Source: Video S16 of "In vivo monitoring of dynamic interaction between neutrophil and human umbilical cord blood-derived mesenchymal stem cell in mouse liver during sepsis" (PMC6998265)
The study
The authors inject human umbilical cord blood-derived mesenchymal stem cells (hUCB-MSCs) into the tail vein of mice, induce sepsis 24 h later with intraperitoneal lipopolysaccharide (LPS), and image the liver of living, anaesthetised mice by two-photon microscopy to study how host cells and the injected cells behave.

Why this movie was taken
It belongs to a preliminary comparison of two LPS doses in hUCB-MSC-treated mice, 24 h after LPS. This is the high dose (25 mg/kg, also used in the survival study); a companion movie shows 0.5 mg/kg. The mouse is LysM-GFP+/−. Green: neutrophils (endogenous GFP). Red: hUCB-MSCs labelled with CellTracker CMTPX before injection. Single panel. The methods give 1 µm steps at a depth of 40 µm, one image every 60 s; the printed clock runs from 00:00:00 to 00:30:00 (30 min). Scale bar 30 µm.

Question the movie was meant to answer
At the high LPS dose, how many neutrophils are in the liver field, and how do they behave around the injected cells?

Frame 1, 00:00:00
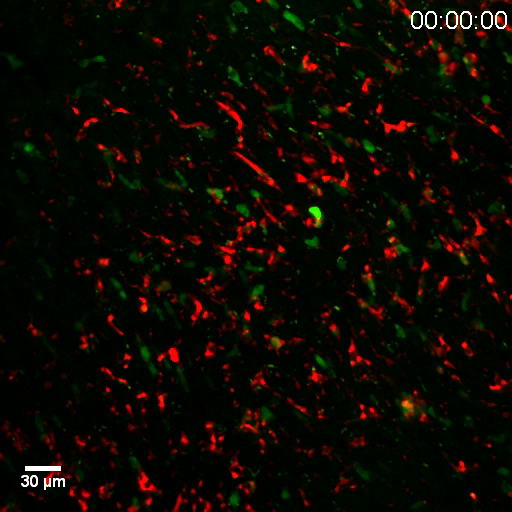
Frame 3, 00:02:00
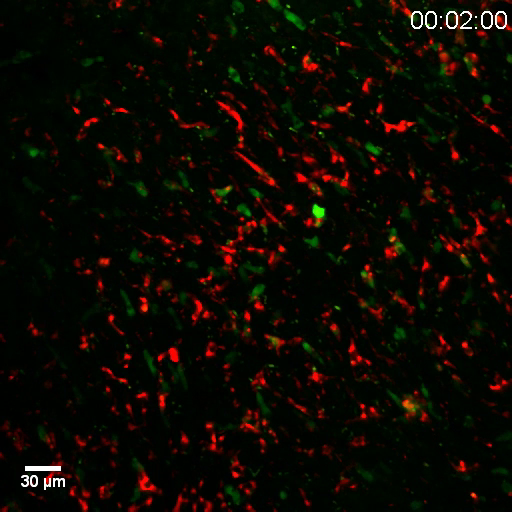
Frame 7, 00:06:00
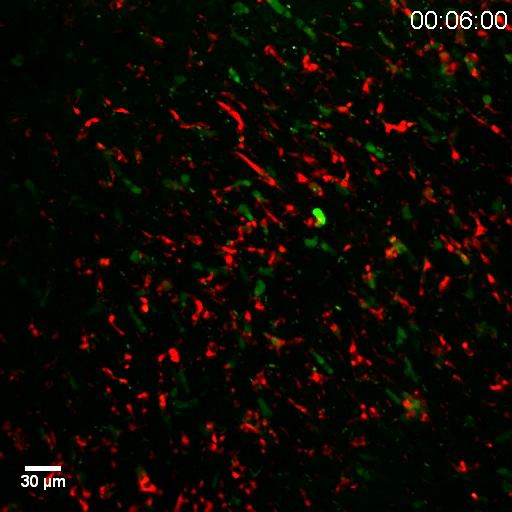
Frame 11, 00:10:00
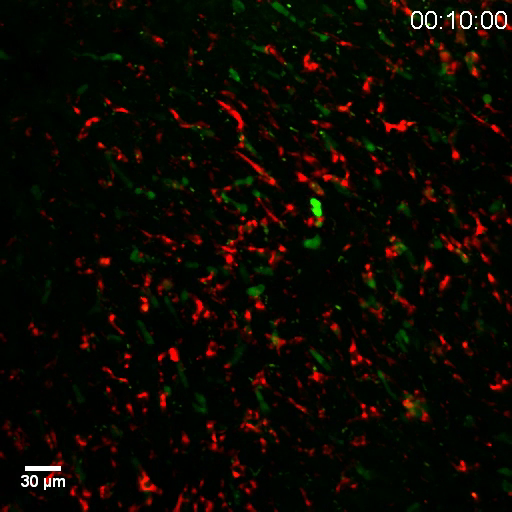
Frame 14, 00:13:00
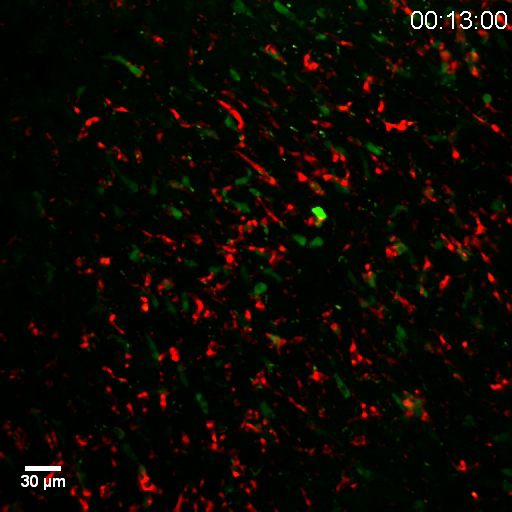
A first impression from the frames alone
CMTPX bodies may be too numerous, as well as too small, to be injected MSCs. Frames: a field roughly 0.4 mm wide (from the scale bar) holds, by eye, a few hundred small, branched or strand-like CMTPX bodies. I followed none that moved independently, divided or clearly disappeared. Inference: if this density held through the liver, even over a slab tens of micrometres thick, the total would be tens of millions of bodies or more, which is probably beyond an ordinary mouse MSC dose (the dose is not given here). Most bodies could then be fragments, host cells such as Kupffer or endothelial cells that took up dye or debris, or autofluorescence. If so, most apparent neutrophil-MSC encounters here would be neutrophil-host cell encounters. The summary raised identity from shape; the abundance argument is separate and stronger, but it depends on this field being representative.

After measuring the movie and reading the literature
Far more red bodies than injected cells
In four of four liver movies counted, the red objects labelled as injected human stem cells outnumber what the whole injected dose could supply if spread evenly through the liver, so most are probably not separate intact stem cells, although what they are was not tested.

Three tests that would settle identity are missing: a human nuclear marker with host-cell stains, dead-cell or dye-only mice, and a red-channel control without dye. None can be made from these files. What follows is a count, with an inference.

The red bodies are many, small and still. The main field, 427 um wide, holds 151-310 by threshold and 166 after neighbours are merged at a middle threshold. Most are about 5 um across. In the main movie 95% of 217 stay within 2 um for 28 minutes, against 37% of 143 green peaks.

The paper gives the number the first reader lacked: two million cells per mouse. If the whole dose were spread evenly through a 1 mL liver, a 40 um slab of this field would hold about 15. The excess is about 11-fold, and 8-fold at the strictest threshold. Three other treated fields give about 11-, 8- and 6-fold. Slab depth is read from ambiguous wording, and the fields were chosen by the authors. Reconciling the main movie would need a slab of about 455 um.

Several results limit the claim. Bodies of at least 10 um number 14-16 in the main field, about the ceiling itself, so the larger ones could be injected cells. The red volume, on assumed thickness and cell size, equals about one full dose, so plain fragments would suffice without any host cell. Spacing gives no support for a Kupffer pattern. Red bodies in S4 persist less well, at 70%. The stellate-cell fields in Fig. S3b look sparser in red by eye, so the excess may not extend to them.

The claim kept is that in four of four counted fields most red bodies are not separate intact injected cells. Debris or dye in resident sinusoidal cells is the leading inference, at less than even odds. That most neutrophil encounters are with host cells was not measured.

Published work makes this ordinary. Liver label without viable mouse MSCs at 24 h is known. In the cited model study 14 of 143 marrow dye events were intact, though its authors argue that some cells survive. Dye-labelled MSC signal over macrophages is also known.

The source paper's matching figure, S2, counts neutrophils only, and the other text and figures seen never compare red bodies with dose. Figures 1 and 2 were read by legend only. What remains new is the dose-versus-count mismatch in these movies, a useful caution rather than a discovery.

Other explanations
1) Free or lodged fragments: about 27%. For: volume budget, size. Against: stably branched shapes, weak. 2) Intact MSCs cut into several bodies by thin processes or thresholding: about 8%. For: the largest bodies roughly match the dose ceiling in S16 and S4. Against: merging still leaves 166, and mean nearest-neighbour distance of merged bodies (19.0 um; random 17.0 +/- 0.7) shows no clustering, but merging itself inflates it. 3) Hot spots or a thicker slab: about 10%. For: author-chosen fields; the CX3CR1 panels of Fig. S3b look sparser in red by eye (not counted), so the excess may not hold there. Against: four fields agree; 455 um is far beyond the stated 40 um. 4) Autofluorescence: about 5%. Small yellow or white grains occur in no-MSC panels of Fig. S3b without evident red bodies, but those panels name only GFP and SHG. 5) Unbound CMTPX labelling host cells: about 5%; no wash is described.

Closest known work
Nearest: PMC3625565 (opened by passages; the source's reference 31). Same: labelled hMSCs given i.v. to LysM-GFP mice, two-photon, stated doubt between intact cells and phagocytes with debris, 9.8% intact in marrow. Differs: 4 x 10^6 cells, 1,825 labelled cells per mm3 in fixed liver; here about 22,800 bodies per mm3 (40 um slab assumed), 12 times more at half the dose. It also argues that some hMSCs survive intact, which goes against an all-debris reading. PMC3458305 (opened by passages): label without viable MSC in liver at 24 h; debris or phagocytosed label proposed; mouse MSCs. PMC8169682 (opened by passages): dye-labelled MSC signal overlies CD68+ macrophages, not in this liver setting. PMC10353338 (abstract only): dye transfer misleads in xenografts. What is left as new: only the dose-versus-count mismatch in these four movies.

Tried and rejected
Drift as a cause of change: corrected; the uncorrected S15 and S4 persistence of 19% and 6% was drift. After correction red persistence is 91% (S15), 93% (S3) and 70% (S4), so S4 is less stable and immobility is claimed for the main movie only; S4 green (68%) gives no motion contrast. Regular spacing as evidence for Kupffer cells: rejected; merged spacing against random is 19.0/17.0, 22.0/17.5, 22.5/20.9, 23.6/23.5 and merging imposes spacing. Sourced Kupffer density: not found. S2 as no-dye control: rejected.

